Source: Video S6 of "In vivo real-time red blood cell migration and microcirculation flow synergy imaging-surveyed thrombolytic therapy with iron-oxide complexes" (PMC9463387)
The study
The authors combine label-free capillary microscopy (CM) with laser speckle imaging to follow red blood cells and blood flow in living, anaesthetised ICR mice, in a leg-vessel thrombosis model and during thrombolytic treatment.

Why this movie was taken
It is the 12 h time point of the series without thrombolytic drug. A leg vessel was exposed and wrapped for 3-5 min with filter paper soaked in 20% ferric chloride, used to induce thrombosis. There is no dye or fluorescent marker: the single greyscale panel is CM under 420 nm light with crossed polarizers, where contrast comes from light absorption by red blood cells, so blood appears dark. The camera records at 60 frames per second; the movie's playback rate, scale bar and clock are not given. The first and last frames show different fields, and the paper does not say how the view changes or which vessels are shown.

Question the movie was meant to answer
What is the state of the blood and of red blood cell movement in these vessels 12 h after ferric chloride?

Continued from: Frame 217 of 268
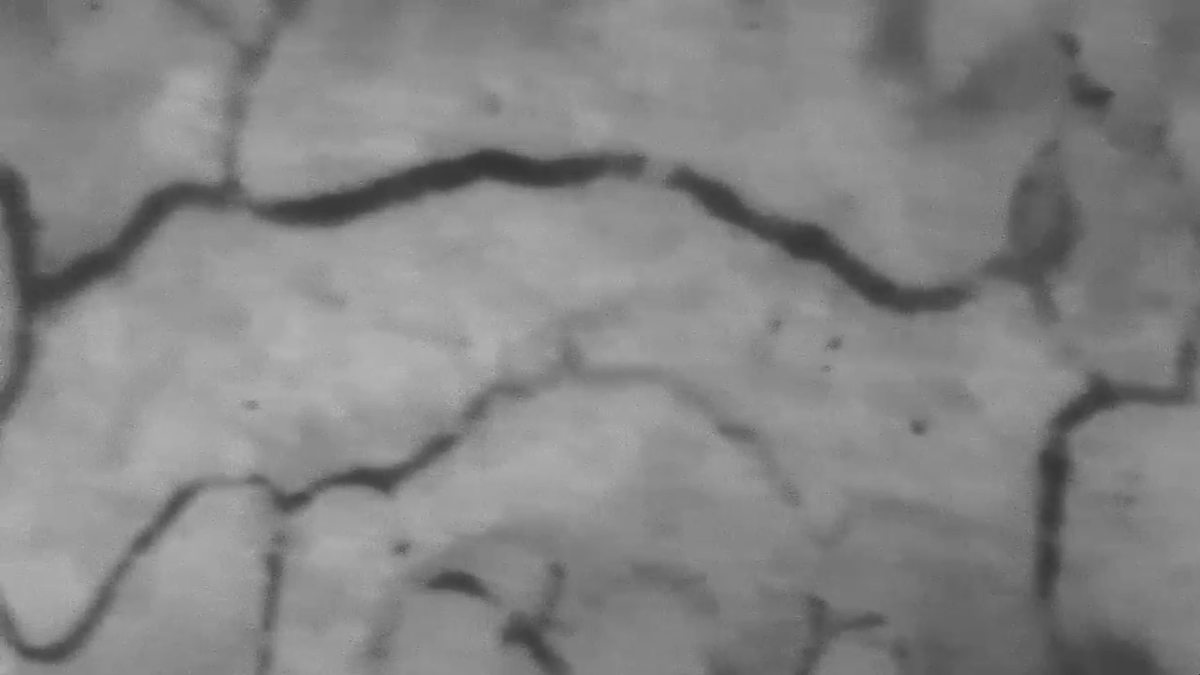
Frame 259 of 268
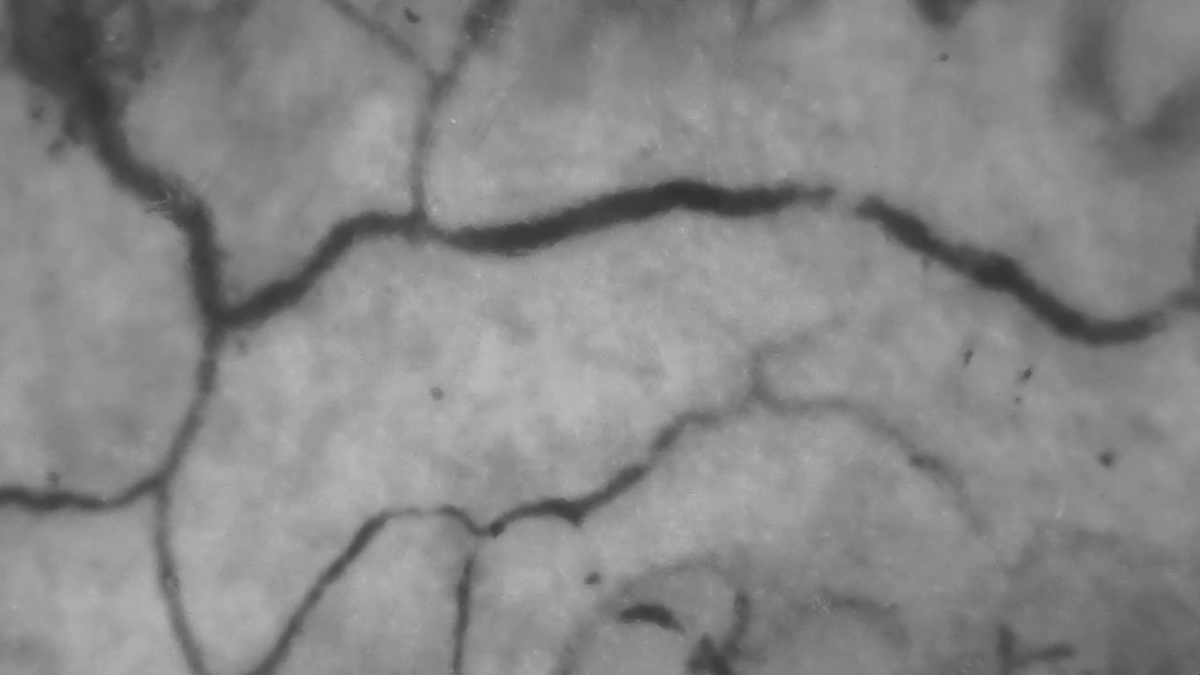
Blood in this network is not uniformly stalled: red cells move to and fro in one fine channel. In the limb joining the Y-junction to the next junction, a short pale gap in the red cell file travels about two vessel widths away from the Y-junction while the field is still sliding, then turns back as the tissue settles. In the limb beyond, the gaps that break the file into dashes first hold still, then run four to five widths toward that junction as the file becomes nearly continuous. Another gap emerges just past the junction and goes on toward the Y-junction by more than four widths, slowing as it goes. These gaps are probably plasma carried between red cells, so this lumen is open and its cells are not clotted. The turn comes just after the slide stops, and the nearby tissue still relaxes by a fraction of a vessel width, so tissue stretch may drive the shuttling instead of the heart. Net perfusion is not shown.

The thick, densely packed vessel keeps its pale break, swelling, outline and internal pattern, which strengthens the case for stationary red cell plugs. Its other limb from the Y-junction leads into a dark area with ragged margins, probably leaked or pooled blood. Dark specks outside the vessels drift a short way and then stop; they are probably loose cells or debris in surface fluid, not circulation.

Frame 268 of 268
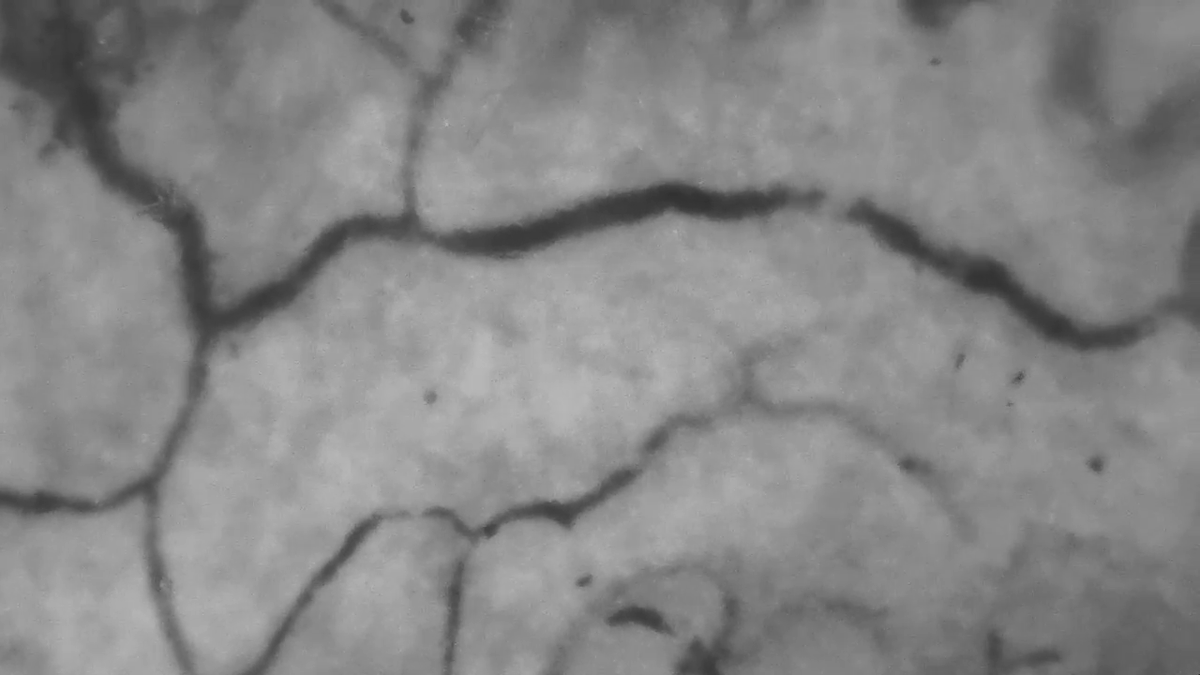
The shuttling in the fine limb dies away as the movie ends: the last pale gap slows to a near halt about three vessel widths short of the Y-junction, so these red cells never settle into steady through-flow. The thick, packed vessel still holds stationary red cells; its pale break, swelling and ragged edges keep their spacing as the tissue drifts slightly. Its far end still fades into the same faint strand, leading to a dark body now re-entering the view, probably the leaf-shaped one. Neither the break nor this end has visibly advanced, as expected of red cell plugs beside cell-poor plasma or fibrin.

In the lower fine vessel, the thin file along its short, flat crest shows a clearer gap, with a darker short piece beside it. A little plasma or a few red cells may have shifted, but focus could do the same, and no direction can be read.

Overall, the movie supports widespread stasis 12 h after ferric chloride: largely immobile, fragmented blood, standing blood in the wide vessel where it could be tested, probable leakage, and back-and-forth movement in a fine channel that remains open. Ferric chloride is the likely cause, but no untreated leg followed for 12 h is shown here.

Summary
Haemoglobin absorbs the 420 nm light, so dark columns show where red cells are packed, while plasma, platelets and fibrin are nearly invisible. Healthy microvessels usually carry moving red cells. Here, 12 h after ferric chloride, most of the blood is immobile. The movie is a survey of the leg (268 frames, about 4.5 s if played at 60 frames per second), so differences between sites are not changes over time. In frames 1-145, a wide vessel stays filled beside ragged patches, probably leaked or clotted blood, and broken small-vessel columns. When the view returns to them (frames 107-145), the patches, the plug and the mottling inside the wide vessel are unchanged. In frames 151-183, beads and blunt-ended columns in pale tissue move only with the tissue. In frames 217-268, a branching network contains a densely packed vessel with a fixed pale break. One finer limb behaves differently: from about frame 220 to 262, plasma gaps travel along it, away from a Y-junction and then back, before nearly stopping.

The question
The movie largely answers this. At 12 h, red cells remain abundant but are unevenly distributed and mostly stationary. In the wide vessel, the internal pattern holds its place over frames 1-24 and is still there near frame 130; in the study's recording before ferric chloride, the pattern in a wide vessel changes from frame to frame. Visible wide-vessel blood is therefore probably standing, although deeper blood is hidden and other stretches moved too fast to test. Ragged patches, interrupted columns (frames 34-183) and the fixed break (frames 217-268) support stasis with probable clotting and leakage. The patches and plug also look the same in the study's 6 h recording, so this damage had lasted for hours. Red cells still shuttle in one fine limb, without proven net flow. Tissue movement, blur and vessels leaving focus limit the test, and clot composition cannot be seen. Without an untreated leg followed for 12 h, prolonged exposure or anaesthesia cannot be excluded as contributors.

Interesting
1. A pale break separates two packed red cell columns and keeps its place (frames 217-268). It could be a platelet- or fibrin-rich plug, trapped plasma or a local constriction. I am confident it is fixed over this interval, but not of its cause. Platelet and fibrin labels plus a plasma tracer would separate these.

2. In a fine limb joined to the packed vessel, plasma gaps move about two vessel widths one way, then gaps run four or more widths back (frames 220-262). I am confident that the cells move, so this lumen is open. The cause is uncertain: the turn follows the end of the field's slide, so tissue stretch may push blood through a bed with no driving pressure, or weak flow may bypass a blockage. A long, stationary recording with line-scan velocities and an electrocardiogram would distinguish these.

3. Ragged patches lie beside the wide vessel (frames 1, 128-145), whereas beaded columns occur in the pale tissue (frames 163-174). Leakage may be more local than stasis, although sites may differ in anatomy or ferric chloride exposure. Confidence is moderate to low. Mapping the paper's contact area, then using endothelial staining, a vascular tracer and histology, would test it.

